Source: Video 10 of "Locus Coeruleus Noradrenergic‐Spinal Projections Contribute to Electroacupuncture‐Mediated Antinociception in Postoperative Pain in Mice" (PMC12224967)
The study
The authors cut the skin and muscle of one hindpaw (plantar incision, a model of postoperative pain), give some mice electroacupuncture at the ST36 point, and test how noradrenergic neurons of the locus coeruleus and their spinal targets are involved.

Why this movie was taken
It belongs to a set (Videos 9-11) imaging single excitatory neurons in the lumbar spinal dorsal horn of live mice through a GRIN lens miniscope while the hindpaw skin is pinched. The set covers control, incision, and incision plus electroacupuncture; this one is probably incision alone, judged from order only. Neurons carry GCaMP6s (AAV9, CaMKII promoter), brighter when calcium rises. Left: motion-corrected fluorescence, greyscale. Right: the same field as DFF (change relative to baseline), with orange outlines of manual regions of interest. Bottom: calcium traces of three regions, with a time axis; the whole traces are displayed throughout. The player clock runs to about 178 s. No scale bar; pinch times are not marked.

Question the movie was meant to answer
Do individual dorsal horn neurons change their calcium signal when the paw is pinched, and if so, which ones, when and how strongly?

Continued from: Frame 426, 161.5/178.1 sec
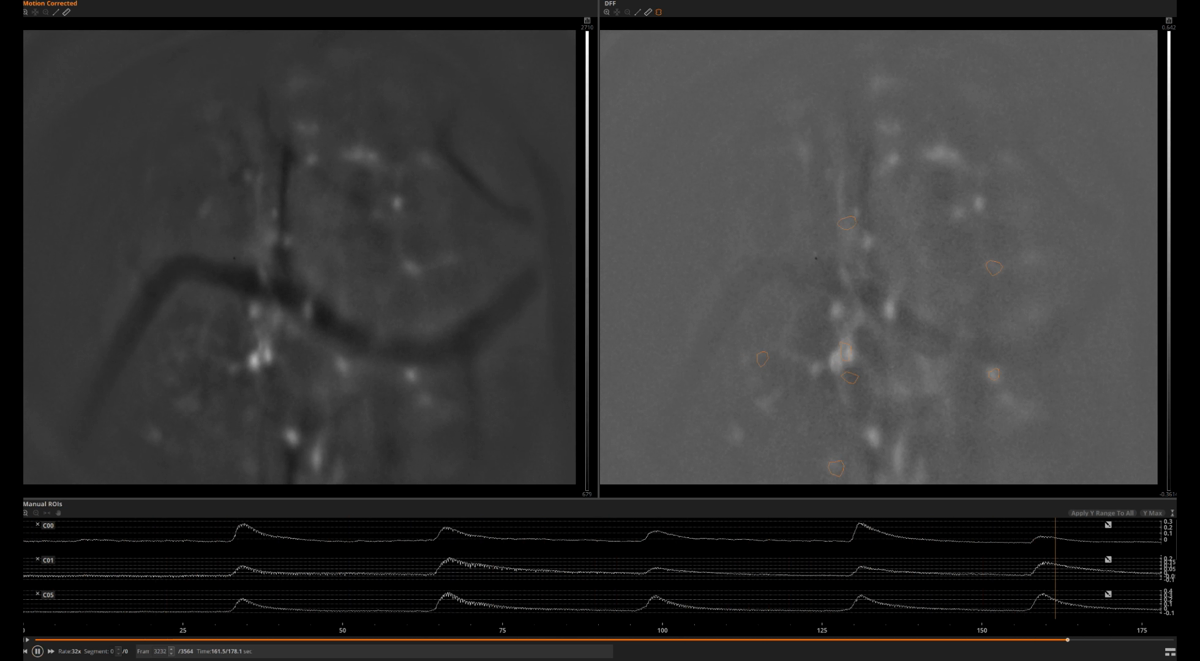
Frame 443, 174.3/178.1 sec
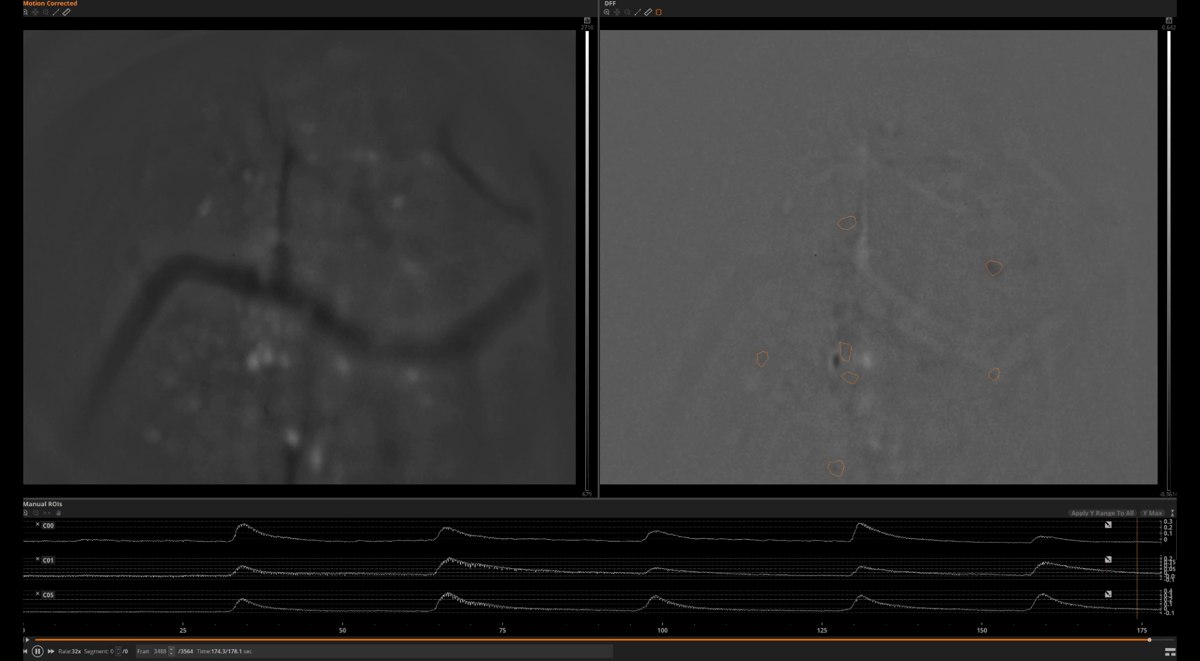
The dorsal horn network recovers from its fifth response and ends at rest, with cells switching off in sequence. Compact somata around the main vessel and paired regions still glow near 163 s, then mostly collapse within about 3 s. The branched neuron, only weakly recruited this time, is already below its whole-recording baseline by about 166 s, whereas the outlined soma across the main vessel from it stays faintly lit until about 168-170 s. These courses again match low C00 and slowly decaying C01.

A small unoutlined cell beside the paired regions behaves differently: it creeps up from about 163 s as its neighbours dim, then holds a faint plateau to 174.3 s. That is not an ordinary GCaMP6s decay, so low-rate late firing or a slow drift in focus or baseline is likelier.

The formerly slow soma regains its dark core near 166 s while its rim still glows. Because the rim is bright at both onset and recovery, overlapping processes or a slight shift now seem as likely as delayed somatic calcium.

The traces end flat, so five responses leave no visible synchronous ongoing firing; this recording alone cannot show whether the responses are sensitised.

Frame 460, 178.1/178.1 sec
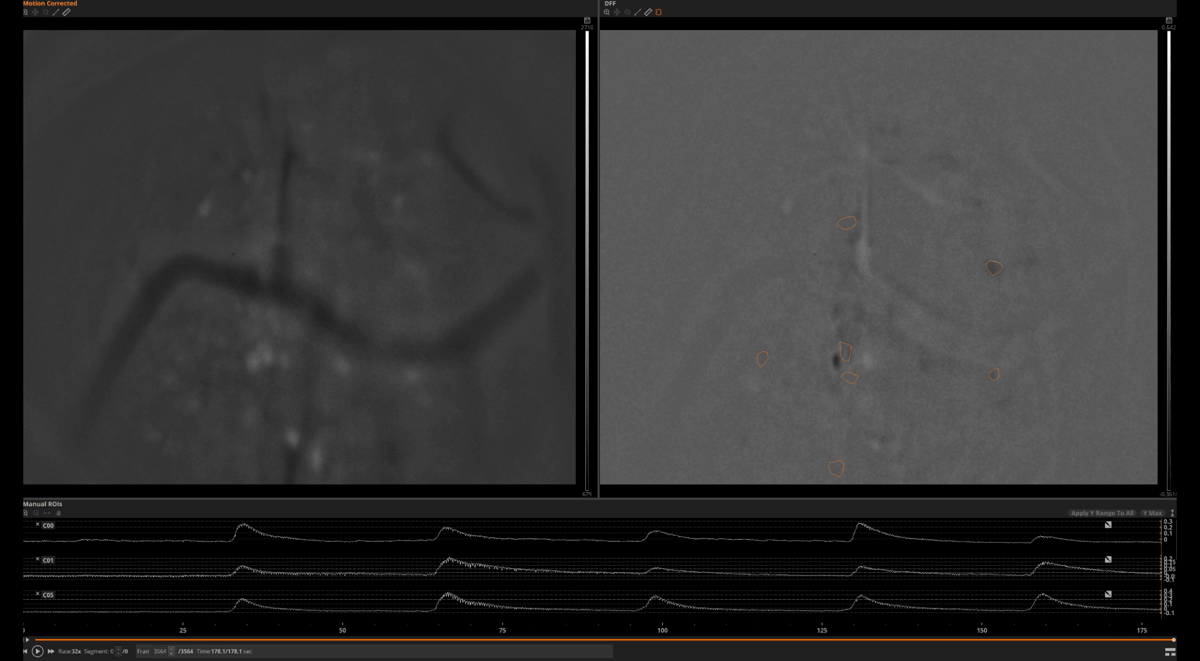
The dorsal horn neurons stay at rest to the end of the recording, about 18 s after the fifth response peaked. C00, C01 and C05 remain flat and no outlined cell fires, so no ongoing synchronous activity follows this last, probably pinch-evoked volley.

The formerly slow soma loses most of its darkness when the pale relief along the vessels fades, then turns sharply dark again as the relief returns, with no matching change in the traces. Calcium is unlikely to fall that abruptly in one resting cell, so I would now attribute most of its sharp dark states, and probably its dark core during the fifth response, to slight tissue movement. By contrast, the branched neuron, across the main vessel from the paired regions, stays dark whichever way the tissue shifts, which fits a whole-recording baseline.

The faint cell beside the paired regions holds the same level whether the relief is absent or present, so brief tissue movement does not explain it. Low-rate firing or slow drift in focus or baseline remains possible.

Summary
Excitatory dorsal horn neurons relay noxious input from skin. In other work, nociceptors excite them through glutamate, while local inhibition and descending noradrenaline restrain them, and neurons differ in how strongly a skin pinch drives them [PMC4123881]. GCaMP6s reports the calcium that enters as they fire. The title cards place this recording after plantar incision.

Here the network is nearly quiet for about 32 s, apart from one small solitary rise in the branched neuron near 9.6 s, then responds together five times, peaking near 34, 66, 99, 131 and 160 s. This rhythm fits repeated pinches. Each response rises within a few seconds. Diffuse bands, probably neurites and out-of-focus cells, brighten with or before somata and fade first, while compact cells outlast them by seconds. Traces usually fall to half in about 3 s; C01 takes about 7 s after the second response.

The responses neither build up nor run down steadily: C01 and C05 peak highest in the second, C00 in the first and fourth. The second recruits the most distinct set of cells; the third, fourth and fifth resemble one another. No synchronous firing continues between responses. Dark somata at rest reflect a whole-recording baseline, deepened in the formerly slow soma by slight movement. Vessels that darken during responses probably reflect background filtering.

The control recording (Video 9) shows the same vessel pattern, so apparently the same field, and its cells also respond, to six events. Seven matched cells brighten about 1.2 to 2.8 times as much after incision in display units. That fits sensitisation but does not prove it, because it is one field and pinch force, focus and gain are not matched. The electroacupuncture recording (Video 11) shows another field and cannot be compared cell by cell.

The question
The movie largely answers this. Individual neurons clearly change their calcium signal: cells dark or faint at 64.0 s are bright at 99.1 s and fade to rest by 178.1 s. The branched neuron, the upper paired region and many unoutlined cells respond repeatedly. The isolated cell responds clearly only in the second response, and the edge cell mainly then. The lower paired region also brightens only then, largely with the surrounding band. Comparing the outlined regions with the traces links C00 to the branched neuron, C01 to the outlined soma across the main vessel from it, and C05 to the upper paired region. C00 is strongest near 34 and 131 s, C01 near 66 and 160 s. Pinch times are unmarked, so cause and latency remain inferred, and shared haze may alter amplitudes.

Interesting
1. Each response draws on a partly different set of neurons. The isolated and edge cells join in the second; C00 is high in the first and fourth, C01 in the second and fifth. Pinches may have reached different receptive fields, or force or inhibition may have varied. The pattern is clear, its cause uncertain. Randomised, force-controlled pinches at mapped sites would test it.

2. A cell against the thin vessel is silent in the first two responses and joins from the third. It brightens while C00, C01 and C05 fall, is the brightest in DFF at 134.3 s, and then takes about 9 s to lose half its signal. It may receive polysynaptic input or fire an afterdischarge. I am moderately confident that it is late; slow calcium clearance or clearing haze could contribute. A faster indicator and electrical recording would separate these.

3. A diffuse band brightens before distinct somata at 64.0 and 129.5 s. Dendrites, axons or deeper cells may be activated first. My confidence is low to moderate, because the control's unfiltered images show the whole field glowing during each response. Two-photon imaging with soma-targeted GCaMP and a calcium-insensitive reference would test it.

